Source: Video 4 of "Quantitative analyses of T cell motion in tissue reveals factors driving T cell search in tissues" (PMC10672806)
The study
The authors track T cells in several mouse tissues (lymph node, small intestinal villi, and lung under two inflammatory conditions) by microscopy and compare measures of their motion, such as speed, turning angle, directionality, confinement and volume searched.

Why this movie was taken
It is the example for influenza-infected lung. Naive CD8 T cells from Ubiquitin-GFP mice were transferred into naive C57Bl/6 mice, which were then infected with HKx31 influenza. At day 8 the lung was removed and imaged as an explant in a heated, oxygenated chamber. The transferred CD8 T cells, by then effector cells, are GFP-positive (green); no other marker is described, and the dim green background is not explained. Single panel. The printed clock runs from 0'0" to 44'15" (read as minutes and seconds); scale bar 50 µm. The microscope used for this clip (confocal or two-photon) and the frame interval are not stated. The image edges sit differently in the first and last frames; the reason is not given.

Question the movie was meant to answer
How do effector CD8 T cells move, if at all, within influenza-infected lung tissue?

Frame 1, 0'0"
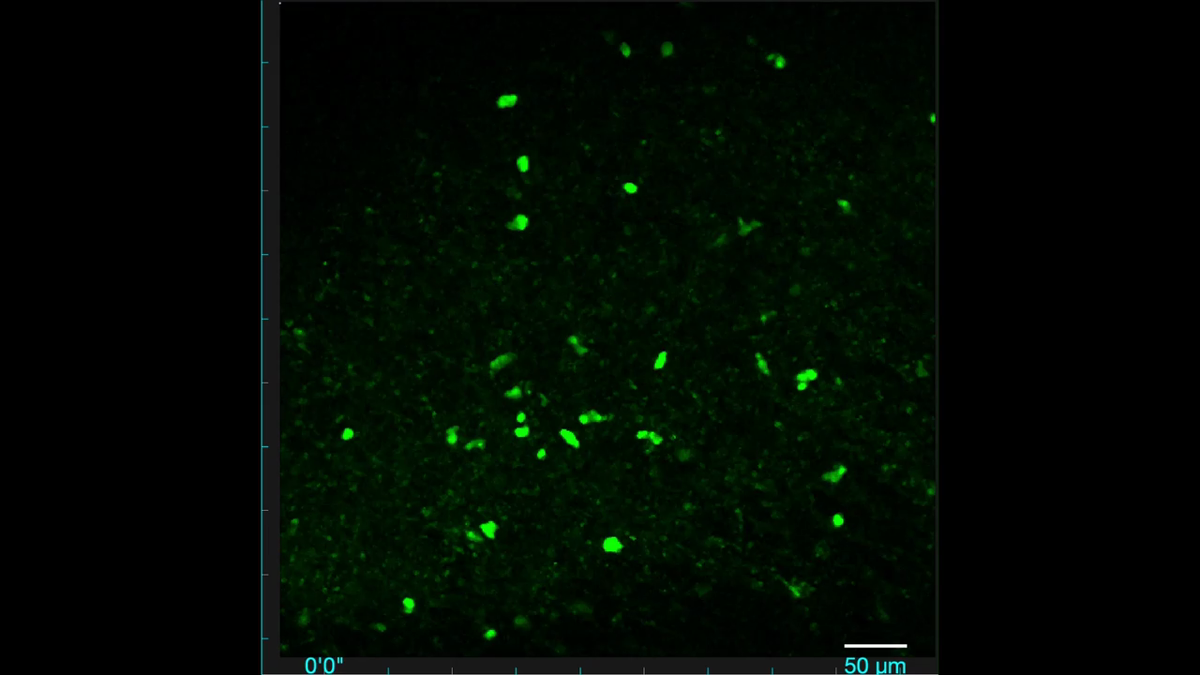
Effector CD8 T cells are scattered through an influenza-infected lung eight days after infection, around the time when, in other work, these cells peak in the lung and help clear virus. They descend from transferred naive cells that were probably primed in the draining lymph node, then expanded and entered the lung from blood. A CD8 T cell kills by touch: its receptor must meet viral peptide on MHC class I before it releases perforin and granzymes, so its movement determines how many epithelial cells it can inspect. Crawling relies on actin pushing the front and myosin squeezing the rear, while chemokines, adhesion and the packed alveolar walls steer or hold the cell. The movie asks which of these behaviours dominates.

Roughly three dozen GFP-positive T cells are visible, unevenly spread, with a looser group in the lower central tissue. Some are compact and round, about 10 µm across; others are elongated to around 20 µm, bent or branched, which suggests polarised, crawling cells or cells moulded by narrow spaces. Several touch or lie close together, perhaps around shared targets or vessels, but infected cells, airways and vessels are unlabelled. The dim speckle may be tissue autofluorescence. Shape alone cannot show who is moving.

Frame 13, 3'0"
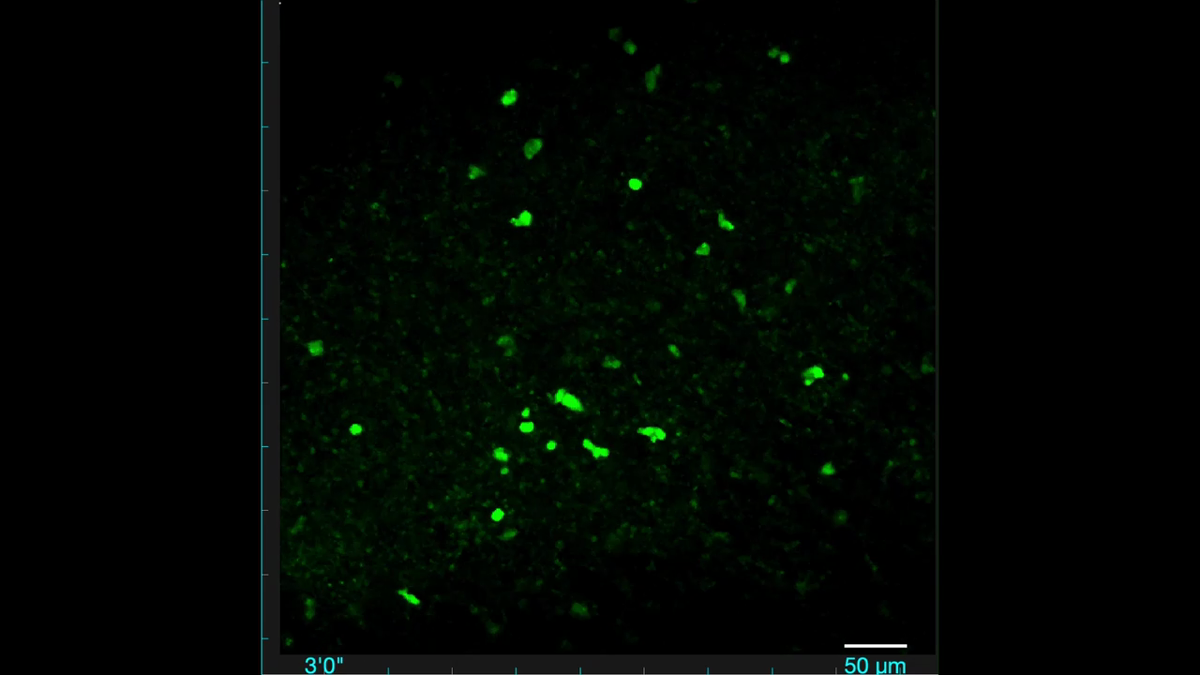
The effector T cells are behaving in at least two ways: some crawl through the lung while neighbours stay put. In the lower central group, an elongated cell advances along its long axis, bends and becomes lobed, covering about 20 µm in three minutes. A second shifts the opposite way as a third, dimmer at first, crawls roughly 35 µm toward it, and by 3'0" the two form one elongated outline. Near the upper edge, one cell covers perhaps 30 µm, stretching as it goes. That suggests roughly 6–12 µm/min for the movers, and their opposing headings argue against flow or one shared gradient.

A close rounded pair within the lower group and two of the rounded upper cells shift only a few µm. They may be held by antigen contact or adhesion, or be pausing. A compact upper cell between those two moves about 15 µm, so a round shape does not guarantee arrest. A compact cell near the lower edge elongates with little net displacement, so polarity and travel can separate. A large bright cell below the group vanishes, probably leaving the imaged depth; death is not shown.

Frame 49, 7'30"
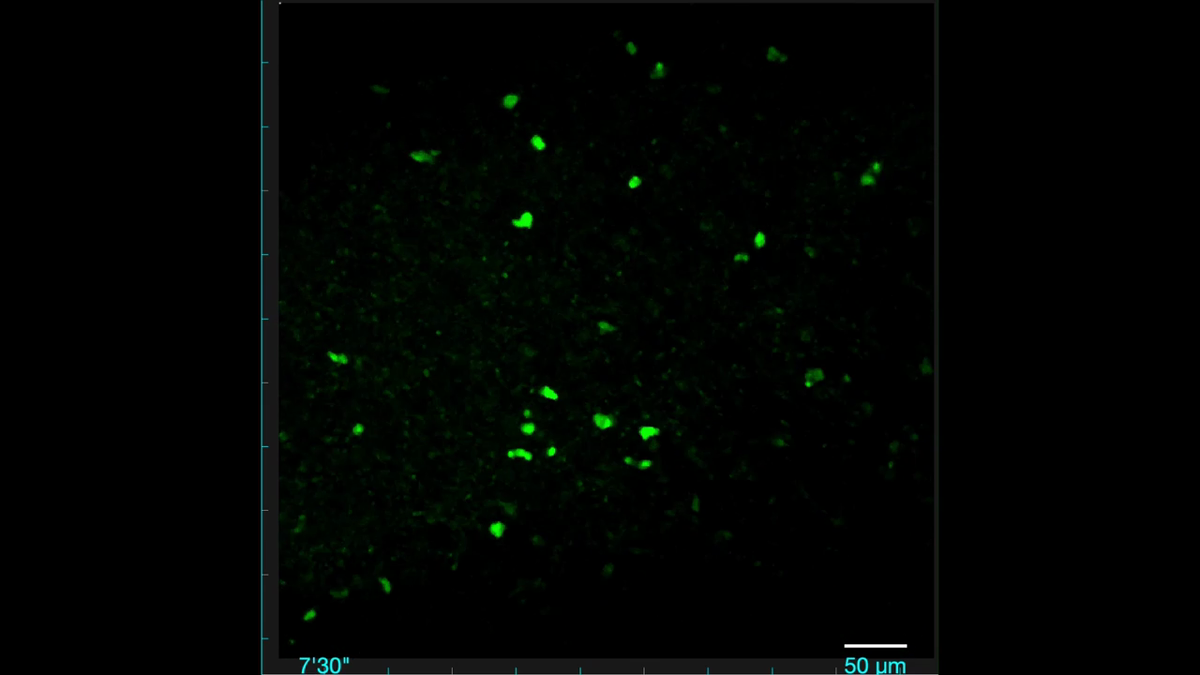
The effector T cells are switching between runs and stops, so individual cells are not fixed as movers or stayers. In the lower central group, the bright elongated body at 3'0" separates into two cells, so the earlier meeting was a passing overlap or brief contact. One travels about 25–30 µm in roughly two minutes, then halts as an irregular, lobed cell. Its partner mostly lingers, stretching late before shifting slightly the other way. Below them, a third cell crawls about 35 µm, thinning behind its body.

Elsewhere, a cell in the upper left covers about 40 µm, while two on the opposite side travel in a shared direction and then slow. That local alignment could reflect a common alveolar wall or vessel, or chance. Stops probably reflect antigen contact, adhesion or reorientation. A branched cell and a round one remain in place throughout, so branching does not mean travel. Several right-hand cells dim along with the background, which favours a focus or depth change over death.

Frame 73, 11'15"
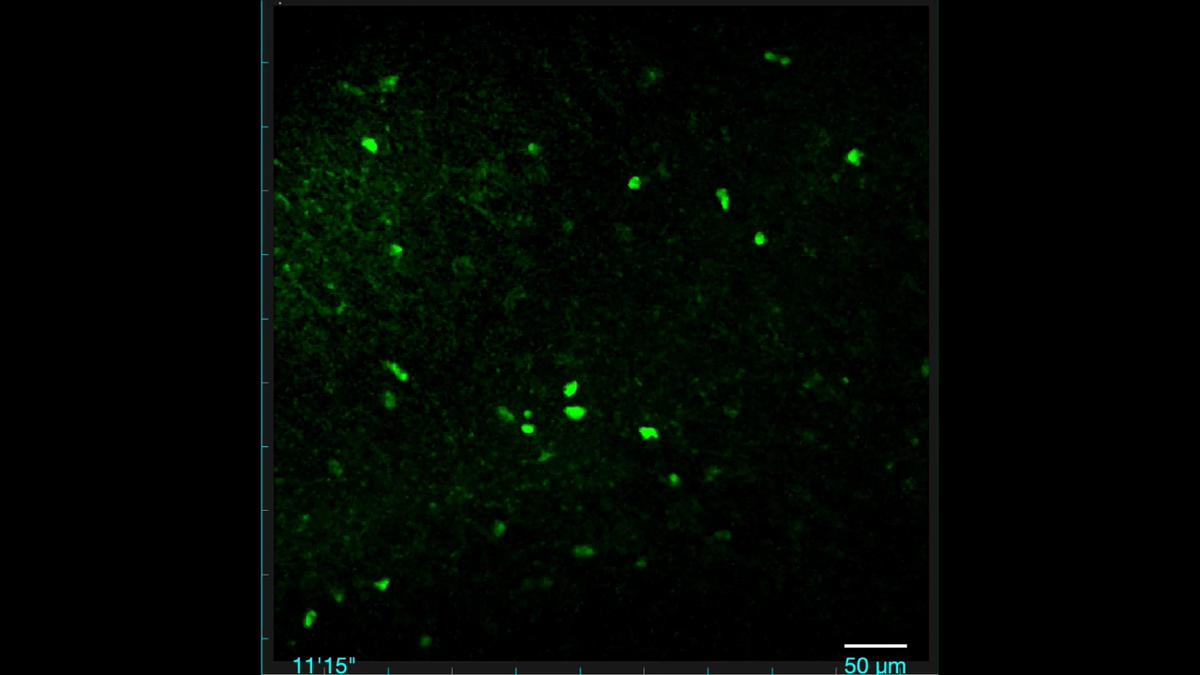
The effector T cells keep mixing sustained runs with long holds, and one cell passes close to a stationary neighbour without being captured. On the right side of the tissue, a motile cell beside a compact, anchored one first crawls obliquely away, then turns and lengthens along its new path. It covers about 50 µm in under four minutes (roughly 13 µm/min), faster than my earlier estimate. The neighbour barely moves, so shared tissue flow cannot explain the run; local adhesion or antigen probably holds one cell and not the other.

In the lower group, two cells converge from opposite sides. One creeps steadily, while the other stays put until about 9'0", branches, then shifts, leaving them about 20 µm apart. They may share a path or a cue. The adjacent rounded pair and an irregular cell nearby stay anchored throughout.

Several upper cells vanish or dim after 9'45" as the background pattern changes abruptly; a depth shift is likelier than death or a synchronised departure.

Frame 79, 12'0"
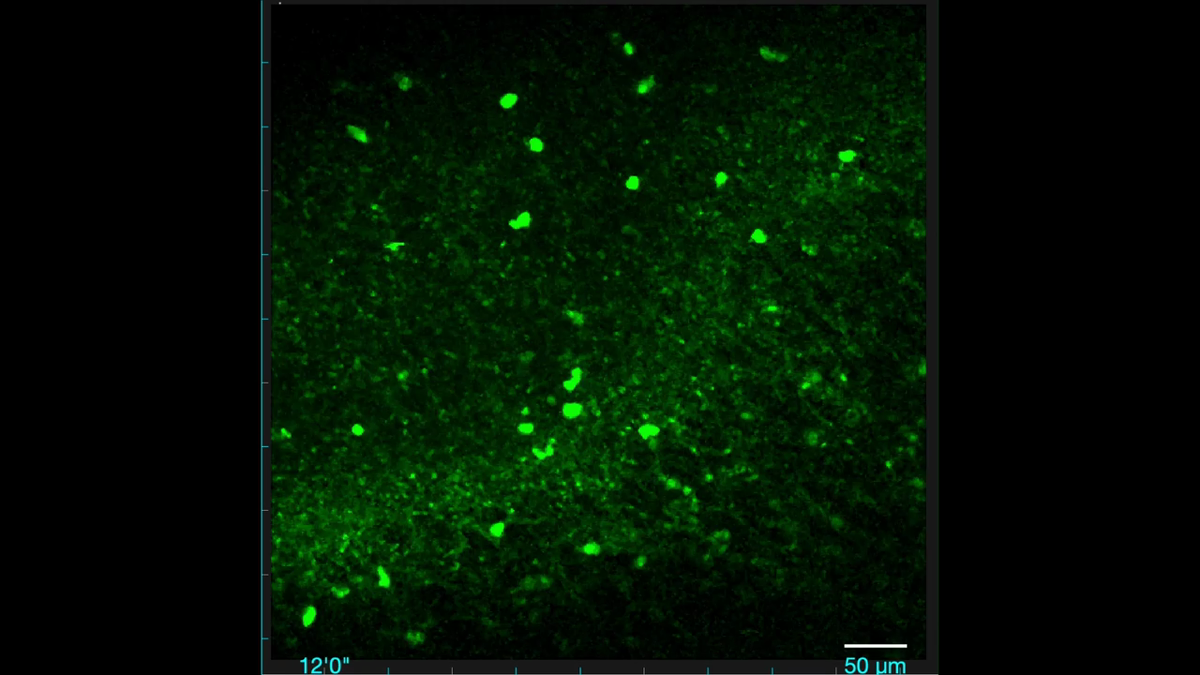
Over these 45 seconds the effector T cells mostly hold position, while a few keep crawling or change shape. In the lower group, the upper of two neighbouring cells stretches into a bent body and its centre shifts under 10 µm, while the broad cell just below it and the rounded pair stay put. The anchored cells are still held, perhaps by antigen or adhesion, while their neighbour repolarises. On the right, an elongated cell shifts about 15 µm along its axis and becomes compact, as if its rear has retracted; the compact cell nearby hardly moves. Near the lower left, another cell lengthens with little net travel.

Bright cells reappear in the upper tissue as dim lower cells and the background brighten together. This supports the earlier depth-shift reading over death or mass departure, although it cannot prove these are the same cells. Such shifts also make the 15 µm step a poor measure of speed, and new arrivals, such as a round cell on the left, need not have crawled in.

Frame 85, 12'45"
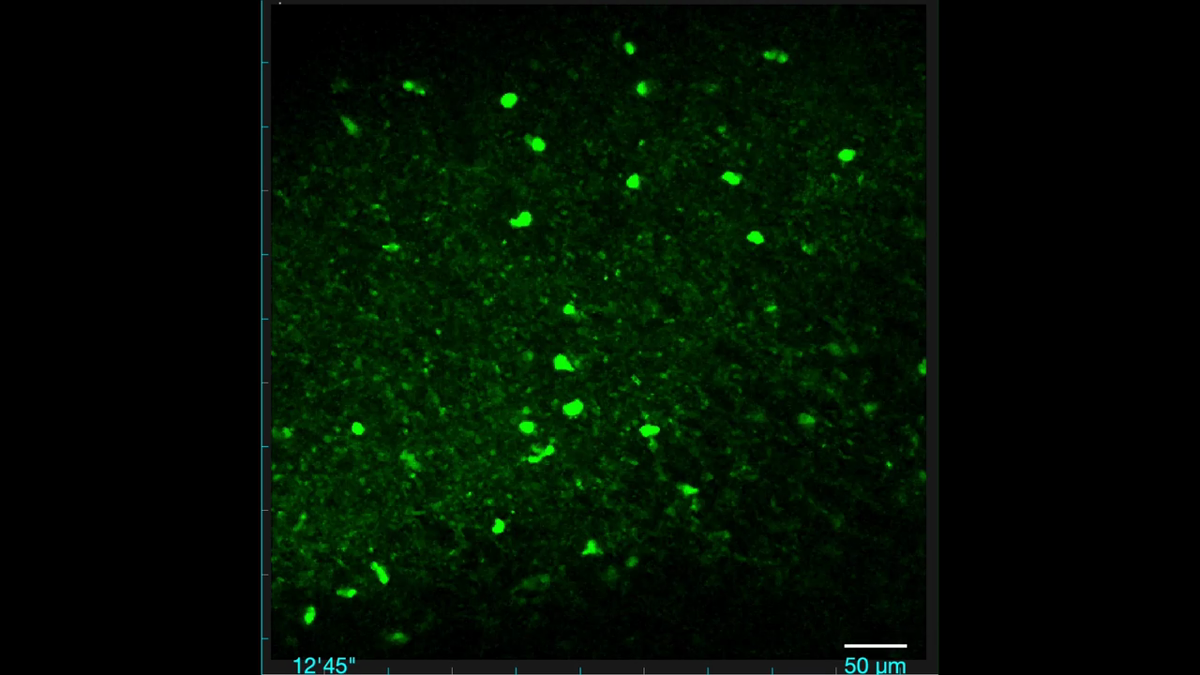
The effector T cells continue to mix anchoring with local crawling, and the bent cell in the lower group has now turned its stretch into travel. Its centre moves about 15 µm away from the broad neighbour below, while its body shortens to a compact wedge with a tapered rear, consistent with actin-driven advance followed by myosin-driven retraction. The neighbour hardly shifts, so their earlier approach did not become a lasting contact. The dim cell ahead also shifts the same way and becomes compact; a shared path is possible, but unproven.

The nearby irregular cell straightens from a V into an elongated, lobed body with little net travel, so being held does not prevent it from probing its surroundings. In the upper right tissue, a compact cell elongates and moves about 8 µm as others stay fixed.

The bright background band evens out, but the fine tissue speckle largely persists and held cells stay within 1–2 µm. These short steps are therefore probably real movement, though brighter cells still need not have newly arrived.

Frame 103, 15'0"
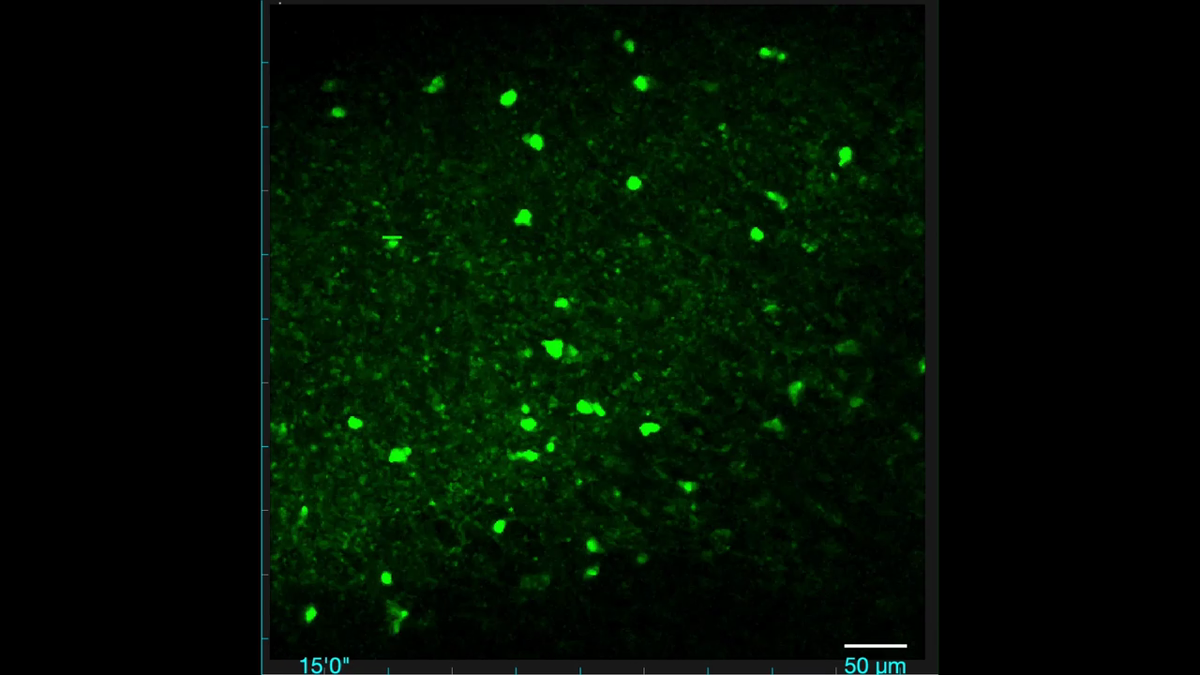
Effector T cells that were held a minute or two ago are now breaking loose, which supports reversible arrest rather than fixed movers and stayers. In the upper right tissue, a cell first becomes broad and lobed, then reorients and elongates by 14'15", covering about 40 µm overall (roughly 17 µm/min). Its compact neighbour barely moves, so local adhesion or antigen probably differs between them. The runner ends thin and dimmer, perhaps threading deeper between alveolar walls.

In the lower group, the wedge-shaped cell advances another 15 µm. The broad cell behind it stays largely anchored until about 13'29", then tapers and stretches the other way into a two-lobed body, as if squeezing through a narrow gap, although a second cell could be overlapping it. The irregular "cell" I described earlier separates into two bodies, so it may have been two touching cells; division is not shown.

Near the lower left, one cell travels about 45 µm and meets or overlaps another.

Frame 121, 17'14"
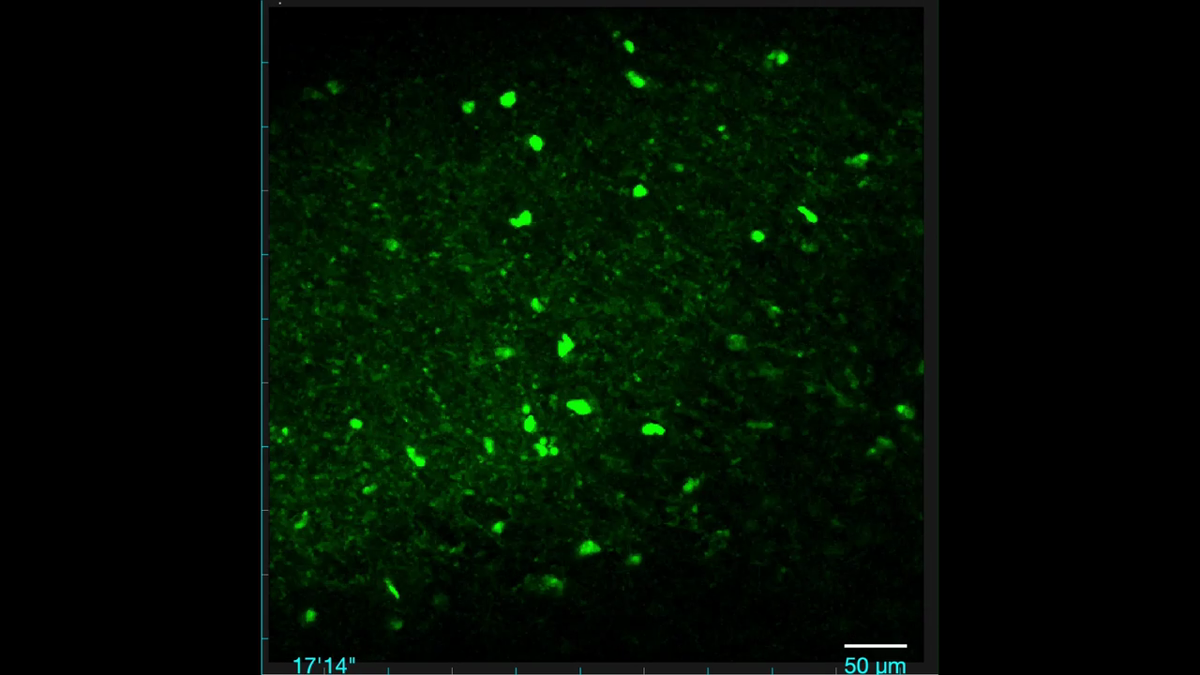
The effector T cells that have started a run now sustain it by cycling their shape, while anchored neighbours let them pass. In the upper left tissue, a lobed cell rounds up, stretches diagonally, then compacts again, covering about 33 µm in steps of roughly similar length (about 15 µm/min). This fits actin-led extension followed by myosin-driven rear retraction. The nearby round cell stays fixed, so the runner has not been carried by flow. The upper-right runner brightens again and advances another 28 µm, so its earlier thinning and dimming was not a lasting departure into deeper tissue.

In the lower group, the two-lobed body draws into one compact cell with little travel, favouring a withdrawn extension, although overlap remains possible. Below it, a cell closes on its small neighbour, and they become a tight, many-lobed cluster. This may be contact around a shared target or mutual crowding; fragmentation is possible but unproven. Near the lower left, a round cell stretches into a thin rod only in the last 45 seconds, another late release from rounding.

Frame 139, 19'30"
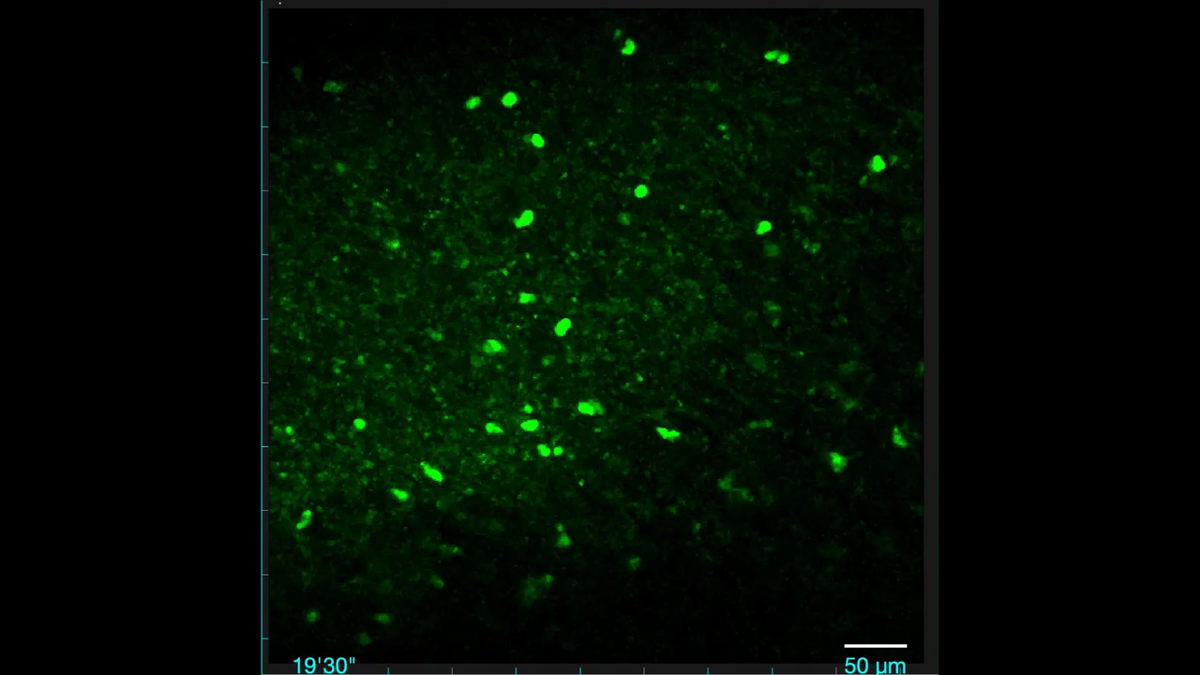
The effector T cells keep alternating extension and rounding, but this shape cycle gives very different yields in travel. In the lower group, the former wedge-shaped cell stretches into a rod, then retracts its rear and rounds up about 16 µm further on. It gains nothing in the last 45 seconds, so it has paused. The broad cell behind it bends and reshapes almost in place, probably probing while still held. Near the right edge, a compact cell lingers until 18'45", then shifts nearly 20 µm. Two lower-left cells creep about 17 and 25 µm in similar directions, perhaps along shared structure.

The many-lobed cluster resolves into two rounded bodies, favouring transient contact over progressive fragmentation. Near the top, two cells draw together into one lobed profile, which may be overlap or contact.

The upper-right runner fades while its compact neighbour stays bright, elongates and shifts roughly 9 µm. Departure from the imaged depth is likely for the runner, whereas its neighbour was not permanently anchored.

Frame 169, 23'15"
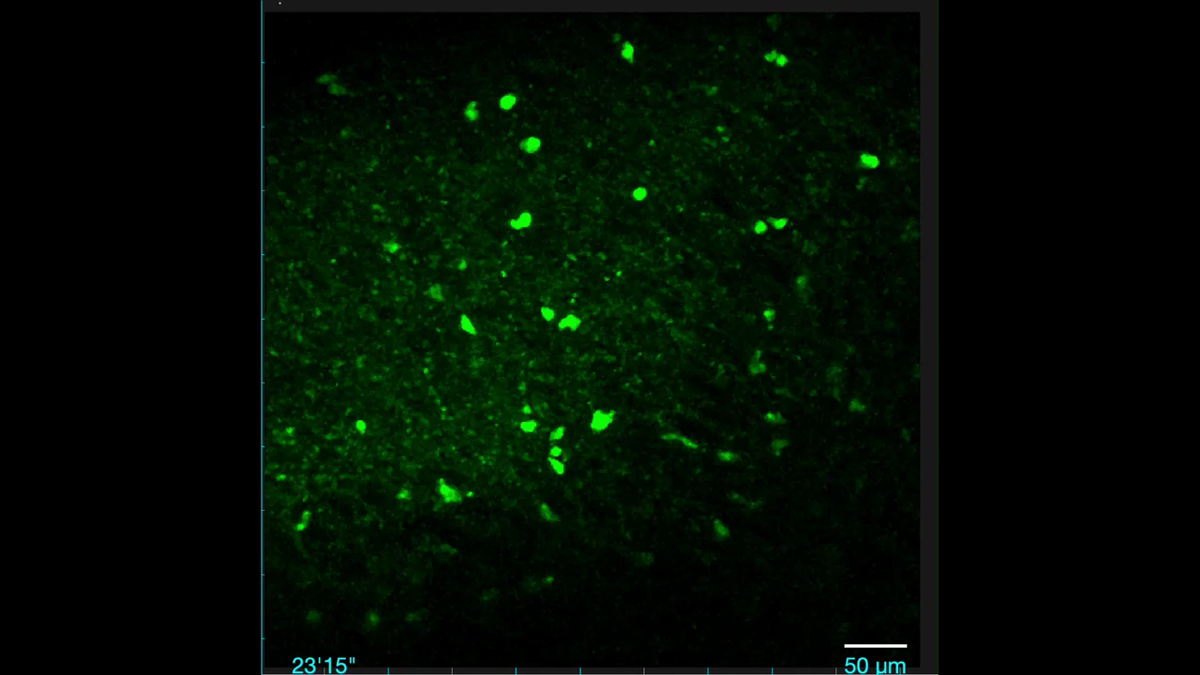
Effector T cells are running into one another and moving on within a minute or two, so in this crowded tissue meeting another T cell is not in itself a stop signal. In the lower group, one small cell barely moves until 21'0", then stretches, slips between the close pair and an anchored neighbour, and comes out on the far side. It covers about 45 µm in just over two minutes (roughly 20 µm/min, the fastest run so far). The larger cell of the pair elongates and shifts around its small partner, which stays put; a swap of identities is possible in the many-lobed tangle at 22'30". This supports transient contact over fragmentation there.

Above them, two cells converge, touch or overlap from about 21'45" to 22'30", then separate. Another creeps steadily for about 25 µm, narrowing as it goes. A cell at the group's edge thins to about 30 µm long, probably threading a tight space.

Several rounded upper cells remain fixed, perhaps still held by adhesion or antigen.

